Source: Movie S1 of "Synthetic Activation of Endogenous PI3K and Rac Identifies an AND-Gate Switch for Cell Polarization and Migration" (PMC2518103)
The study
The authors use HL-60 cells differentiated with DMSO into neutrophil-like cells, plated on fibronectin-coated glass. They use a chemical dimerizer, iRap, to switch on the cells' own PI3K or Rac quickly, without stimulating a receptor, and test what each does to cell shape and movement.

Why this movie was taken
It is the PI3K activation experiment. Transfected cells express YF-iSH (green), a YFP-tagged piece of p85 that binds endogenous PI3K, together with an unlabelled membrane anchor, Lyn-FRB. iRap, added to the whole medium, brings YF-iSH to the plasma membrane. Nuclei are stained with Vybrant DyeCycle (blue). Cells with green and blue are transfected; cells with blue alone are untransfected controls in the same field. Single panel, spinning-disk (Nipkow) confocal, room temperature. The clock reads min:sec, from 00:00 to 15:00, about 15 s per frame. The moment of iRap addition is not stated for this movie. Scale bar 10 µm.

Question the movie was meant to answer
Does uniform activation of endogenous PI3K change the shape or movement of these cells, compared with untransfected neighbours?

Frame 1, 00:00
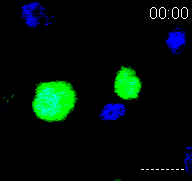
These neutrophil-like HL-60 cells are built to crawl. In neutrophils generally, chemoattractant receptors activate PI3K, the PIP3 it makes at the leading edge helps activate Rac, and Rac drives the actin assembly that pushes the front out, while RhoA and myosin contract the rear. The experiment bypasses the receptor. YF-iSH carries endogenous PI3K catalytic subunit with it, and iRap should tether this complex to Lyn-FRB over the whole plasma membrane, next to its lipid substrate. Because iRap comes from all sides, it supplies no direction; any front that forms must come from the cell's own ability to break symmetry.

At the moment the two clearly transfected cells look unpolarized. Both are compact, one nearly round and about 10 µm across, the other smaller and slightly elongated, and neither extends an obvious lamellipod or tail. YF-iSH fills the cell bodies and overlaps the nuclear stain with no membrane rim, which fits a probe still largely cytosolic and PI3K not yet recruited, although the near-saturated signal could hide a thin rim. Untransfected neighbours, one lying just beside the smaller transfected cell, reveal only their nuclei, so they can report displacement but not protrusion. A single frame cannot say whether any cell is already moving.

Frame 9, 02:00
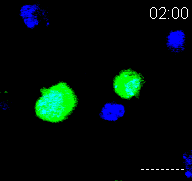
The transfected cells are reshaping their edges but not yet crawling. Within the first 45 s the larger cell loses its smooth outline. It pushes out a blunt corner and a smaller knob about 1 µm long on the same side, while the membrane between them flattens or draws in. Both bumps persist to 02:00, so they are more than flicker, but neither widens into a lamellipod and the cell body stays in place. The smaller cell rounds up from its elongated form, mostly after 01:15, and by 02:00 shows a faint ragged fringe along one side.

Small actin-driven protrusions balanced by cortical contraction probably explain this, with no front yet winning. YF-iSH still shows no membrane rim, so these changes could be ordinary restlessness before iRap or a very early response. Untransfected nuclei move about 1 µm or less, so they are not migrating either, though their edges remain invisible.

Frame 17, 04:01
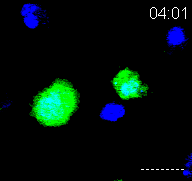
The larger transfected cell begins to spread soon after PI3K is switched on. An on-screen caption, "Synthetic PI3K activation", appears at 02:45 and was absent at 02:30, so it probably marks iRap addition, and the knobs and rounding noted up to 02:00 were probably baseline restlessness. This cell has absorbed its knob by 02:30, then widens from an average of about 9.5 to 10.6 µm by 04:01, its area rising by about a quarter and a dim, ragged fringe appearing on several sides. Newly made PIP3 is probably driving Rac and actin assembly around much of the edge, as expected from a stimulus without direction; flattening or a focus shift could contribute.

The smaller cell's fringe becomes a tapered protrusion of about 2 µm, which persists while shifting along the edge. Because it was already bulging at 02:15, PI3K cannot be credited with starting it. Its interior starts to lose YF-iSH by 04:01 while the cell's total signal holds steady, which could be the first sign of the probe leaving the cytosol, but neither cell has a resolvable membrane rim, so recruitment is still inferred. Neither cell has clearly translocated. Untransfected nuclei shift about 1 µm at most, offering no comparison of edge activity.

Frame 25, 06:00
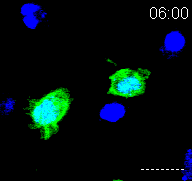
The larger cell now breaks symmetry and sends out a front, about two minutes after the apparent iRap addition. Between 04:18 and 04:46 its spreading becomes one-sided, and by 05:16 a broad lamella fans out while the opposite end narrows, stretching the cell to roughly 15 µm long. Since iRap supplied no direction, local feedback among PI3K products, Rac and actin probably let one region win. Untransfected nuclei brighten at 04:31, so a focus shift may exaggerate the onset, but they then stay fairly steady while the fan keeps growing and while it is lost again, mostly by 05:45. That loss therefore looks like real withdrawal, probably by contraction. It leaves ragged projections and, at 06:00, a narrow protrusion of about 3 µm. The nucleus and opposite edge move about 2 µm toward the fan, the first sign of translocation.

The smaller cell withdraws its taper and rounds up, then projects two points and a flap by 06:00. From about 05:16 YF-iSH outlines much of its edge around a dimmer interior, although the cell's total signal hardly changed up to 05:01. This fits probe moving from cytosol to membrane, about two and a half minutes after the caption. Untransfected nuclei shift about 1 µm or less.

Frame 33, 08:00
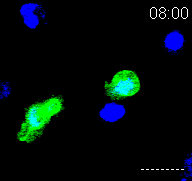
The larger cell settles a contest between two protrusions and takes on a polarized, crawling shape. Its narrow protrusion lengthens to about 4 µm by 06:15, but a second forms beside it by 06:45. The first then rounds into a knob and is absorbed by 07:45, while the second becomes a ragged front. The nucleus follows, moving about 3 µm through a waisted cell body, and the rear advances about 2-3 µm, so this is translocation. Competition for Rac and actin regulators, with myosin contraction retracting the loser and squeezing the rear, probably underlies this.

The smaller cell withdraws its flap, rounds up by 07:00, then protrudes from the opposite side; its body shifts only about 1 µm, so polarity remains unstable. YF-iSH edging appears in both cells, consistent with recruitment but not proof of it.

Most untransfected nuclei stay put. The faint nucleus beyond the larger cell shifts roughly 3.5 µm, mainly by 07:00, though the field margin crops it. Scattered YF-iSH specks around this nucleus mean its cell may be weakly transfected, so it is not a clean example of unstimulated movement.

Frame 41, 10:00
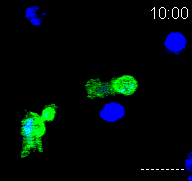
The larger cell keeps crawling with a front and a rear, still without an external direction, while the smaller cell's front comes and goes. The larger cell's front fans out by 08:45, then notches into two lobes. One is largely lost by 09:30, but two prongs are visible again at 10:00, and the front has turned and advanced about 3-4 µm. The nucleus and rear follow by 2-3 µm. The rear pinches into a round, narrow-necked, uropod-like knob, probably squeezed by RhoA-driven myosin contraction while PIP3 and Rac feedback sustain and split the front.

The smaller cell protrudes repeatedly on the same side rather than steadily. It stretches to about 11.5 µm by 08:30, shortens to about 7.5 µm by 09:45, then measures about 12 µm at 10:00, with faint nuclear signal in its waist and its opposite edge barely moved. Regrowing some 5 µm in 15 s would be very fast, and several nuclei also dim around 09:45, so part of this disappearance and return is probably a focus shift.

The untransfected nucleus beside this cell stays put. The faint nucleus near the larger cell, whose transfection is uncertain, drifts about 3 µm and leaves by 09:15.

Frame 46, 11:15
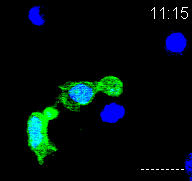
The smaller cell now turns its unstable polarity into directed crawling. Its front advances steadily by about 6-7 µm in 75 s, ending as a ragged, split fan, and its nucleus appears first as a small spot in the waist, then as a large body several µm farther forward. The rear follows by 3-4 µm, fastest at the end, leaving a round knob on a thin neck. Rac-driven actin assembly probably extends the front while myosin contraction squeezes the rear and helps move the nucleus. The growing nuclear outline could also be the nucleus settling into the focal plane: the larger cell's nucleus enlarges over the same 75 s, and the untransfected nuclei are too saturated to exclude a modest focus change. The forward shift is firmer than the change in size.

The larger cell mainly steers: its two prongs merge by 10:30, then the front widens and splits again by 11:00, swinging the cell into a curve. Its rear knob barely moves, suggesting lingering adhesion; faint specks behind it could be retraction fibres.

The smaller cell's front nearly reaches this knob, by chance or a local cue. Untransfected nuclei shift 1 µm or less, strengthening the contrast.

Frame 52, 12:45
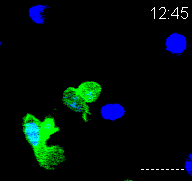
Both transfected cells now remodel their polarity instead of crawling straight on. The smaller cell's rear catches up: its round knob advances about 5-6 µm while its nucleus moves only about 2 µm, shortening the cell from roughly 15.5 to 10 µm. This fits myosin contraction and rear release. Meanwhile its fan withdraws by 12:15, and from 12:30 a thin projection of 2-3 µm grows from its flank. The old front, which had come close to the larger cell, may have lost to internal competition or to contact; the frames cannot separate these. Its nucleus dims while the other transfected nucleus stays bright, so it probably shifts out of the focal plane.

The larger cell's prongs fuse into a broad lamella by 12:00, which keeps swinging sideways. A second protrusion grows beyond its nucleus, and its rear knob moves about 3 µm, broadens into the body and sprouts a spike by 12:30. PI3K activated all around the membrane probably makes such rival fronts easy to start.

Untransfected nuclei within the field shift under 1 µm, though the one beside the smaller cell starts to look smaller and flatter from 12:15.

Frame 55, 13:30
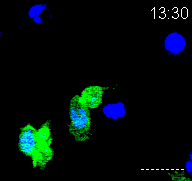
The smaller cell replaces its withdrawn front with a new one and crawls off at a steep angle to its earlier path. The flank projection seen at 12:45 thickens by 13:00 and broadens into a ragged lamella by 13:15, advancing about 4-5 µm in 45 s. The nucleus follows by roughly 4 µm, mostly after 13:00, and brightens while neighbours stay steady, supporting its earlier shift out of focus. The round rear advances only 1-2 µm and trails a thin strand, probably a retraction fibre still attached to fibronectin. Rac and actin feedback probably reset the front, while rear adhesion lags.

The larger cell compacts instead. Its lamella draws in by 2-3 µm, closing the cleft beside the old rear, and its nucleus moves about 2 µm. Contraction has probably overtaken its competing fronts, leaving short spikes but no clear leader.

Fully visible untransfected nuclei move under 1 µm. Another YF-iSH-positive cell appears at the field margin, too cropped to interpret.

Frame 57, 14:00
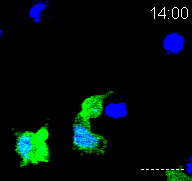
The smaller cell keeps its new front but steers it, bending into a hook. By 13:45 its lamella has broadened toward the side facing the untransfected neighbour, and by 14:00 it has reached about 3-4 µm further that way. The nucleus follows by nearly 5 µm at a fairly steady pace, then elongates obliquely into the turning front. The round rear advances only about 2 µm, so the waist stretches. Its trailing strand appears continuous at 13:45, then shortens and thickens as the tip draws in by about 2 µm. This would fit the outer part of a retraction fibre letting go of fibronectin, though part of so thin a strand could also have dropped below detection. Rac-driven actin probably pulls ahead while myosin slowly brings up the rear.

The larger cell stays compact and indecisive. Its nucleus and opposite edge shift about 1 µm, and a projection beneath the nucleus becomes a pointed corner, but its several spikes still yield no dominant front.

The cropped YF-iSH-positive cell reveals slightly more of itself, by spreading or by moving in. Fully visible untransfected nuclei again move under 1 µm.

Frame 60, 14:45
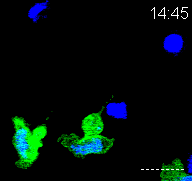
Both transfected cells now run opposing fronts. The smaller cell's rear catches up: its round knob advances about 4 µm while the nucleus moves about 2 µm and turns crosswise, so the waist collapses, probably through myosin contraction. Its existing lamella gains about 2 µm, then between 14:30 and 14:45 a second thin lamella shoots out about 3 µm on the opposite side. YF-iSH outlines both with dim interiors, fitting membrane enrichment. PI3K recruited all around probably lets a rival front ignite. The strand behind is barely visible at 14:15, then shows by 14:45 as a thin, beaded thread ending within about 1 µm of where its tip lay at 14:00, so at least part of it is still attached.

The larger cell lengthens along its nucleus from about 9 to 12 µm, extending a projection beside its nucleus by 14:15 and a ragged fringe at the other end by 14:45. Its flank draws in about 2 µm and its nucleus elongates, but no front leads.

The cropped cell's nucleus enters view as its edge advances 1-2 µm, favouring movement into the field. Fully visible untransfected nuclei again move under 1 µm.

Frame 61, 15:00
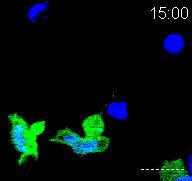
The smaller cell now begins to settle its contest in favour of the newer front. The second lamella gains about 2 µm, ending in a sharp prong, while the older one draws back about 1 µm. A nuclear lobe pushes 1-2 µm into the newer front, so the cell interior is following, probably as Rac-driven actin pulls ahead there and contraction withdraws the loser. The rear knob stays put, and the thread behind it breaks into specks that hold their positions, as expected of retraction-fibre remnants stuck to fibronectin.

The larger cell shifts its nucleus and one end about 1 µm the same way, while its opposite fringe collapses into two prongs, hinting at a leading end.

Fully visible untransfected nuclei again barely move. Overall, these two cells went from restless to repeatedly polarizing and crawling after the apparent iRap addition, supporting PI3K as sufficient to start movement but not to fix its direction. Two cells, and neighbours with invisible edges, limit that conclusion.

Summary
These neutrophil-like cells crawl by building actin at a front and contracting the rear. iRap should tether YF-iSH, with endogenous PI3K, all around the membrane, so stimulation is directionless and the cell must choose a front itself. Until about 02:30 both transfected cells were restless but stationary. After the apparent addition (caption first seen at 02:45), the larger cell spread by 04:01, became one-sided by 05:16 and was crawling by 08:00. The smaller cell protruded and withdrew until about 09:45, then held a front and advanced quickly by 11:15. Both kept remaking polarity: fronts split, merged and were replaced, while round rears lagged, then caught up. By 15:00 their nuclei had moved roughly 11 and 18 µm, almost all after stimulation. PIP3-Rac-actin feedback, with fronts competing and myosin pulling in the rear, probably explains this and is supported in HL-60 cells (PMC10553818), but none of these molecules was imaged here. In the smaller cell YF-iSH began to leave the interior by about 04:00 and outlined much of the edge from about 05:16, fitting recruitment within two to three minutes.

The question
Partly, leaning yes. Transfected cells changed from compact (00:00) to ragged and spreading (04:01-06:00), then polarized and crawling (08:00-15:00), repeatedly changing direction. Three untransfected nuclei that stayed in view ended within about 1.5 µm of their starting positions at 15:00. These neighbours received the same iRap, so the drug alone is an unlikely cause. In the paper's companion Rac movie, two Rac-activated cells spread and ruffled, but their centres moved less than a fifth of a cell diameter in 12 minutes, so ruffling alone does not bring crawling. The evidence supports PI3K activation as sufficient to trigger motility without an imposed direction. Limits: two fully followed cells, a short baseline, an inferred addition time and PI3K activity not measured. Neighbours' edges are invisible, so shape cannot be compared. One faint nucleus also drifted several µm and left by 09:15, but YF-iSH specks around it make its transfection status uncertain.

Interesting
First, a one-sided front took about two minutes in one cell; the other first protruded on its eventual leading side after about four and a half minutes and held that front only after about seven. Recruitment may need to cross a feedback threshold that varies with YF-iSH level or initial polarity. Two cells make this tentative; image PIP3 and active Rac across graded iRap doses, with actin inhibitors.

Second, each cell's nucleus moved ahead of a round, narrow-necked rear (11:15). Amoeboid leukocytes often carry the nucleus forward (PMC12307229, shown mainly in dendritic cells), so the lagging rear is the more striking part. All-round PI3K may leave the rear slow to release while the front and nucleus advance. The arrangement is clear, the cause a guess; image myosin and adhesions, inhibit ROCK, and compare with chemoattractant-driven cells.

Third, the untransfected nucleus beside the smaller cell's path changed from oval (11:15) to squared (13:30) and notched (15:00), its outline shrinking by about a fifth. The crawling cell may have pushed it or released a signal, or the nucleus may simply have rotated or left the focal plane. I have low confidence; label neighbours' membranes, image in 3D, and compare near with distant neighbours.

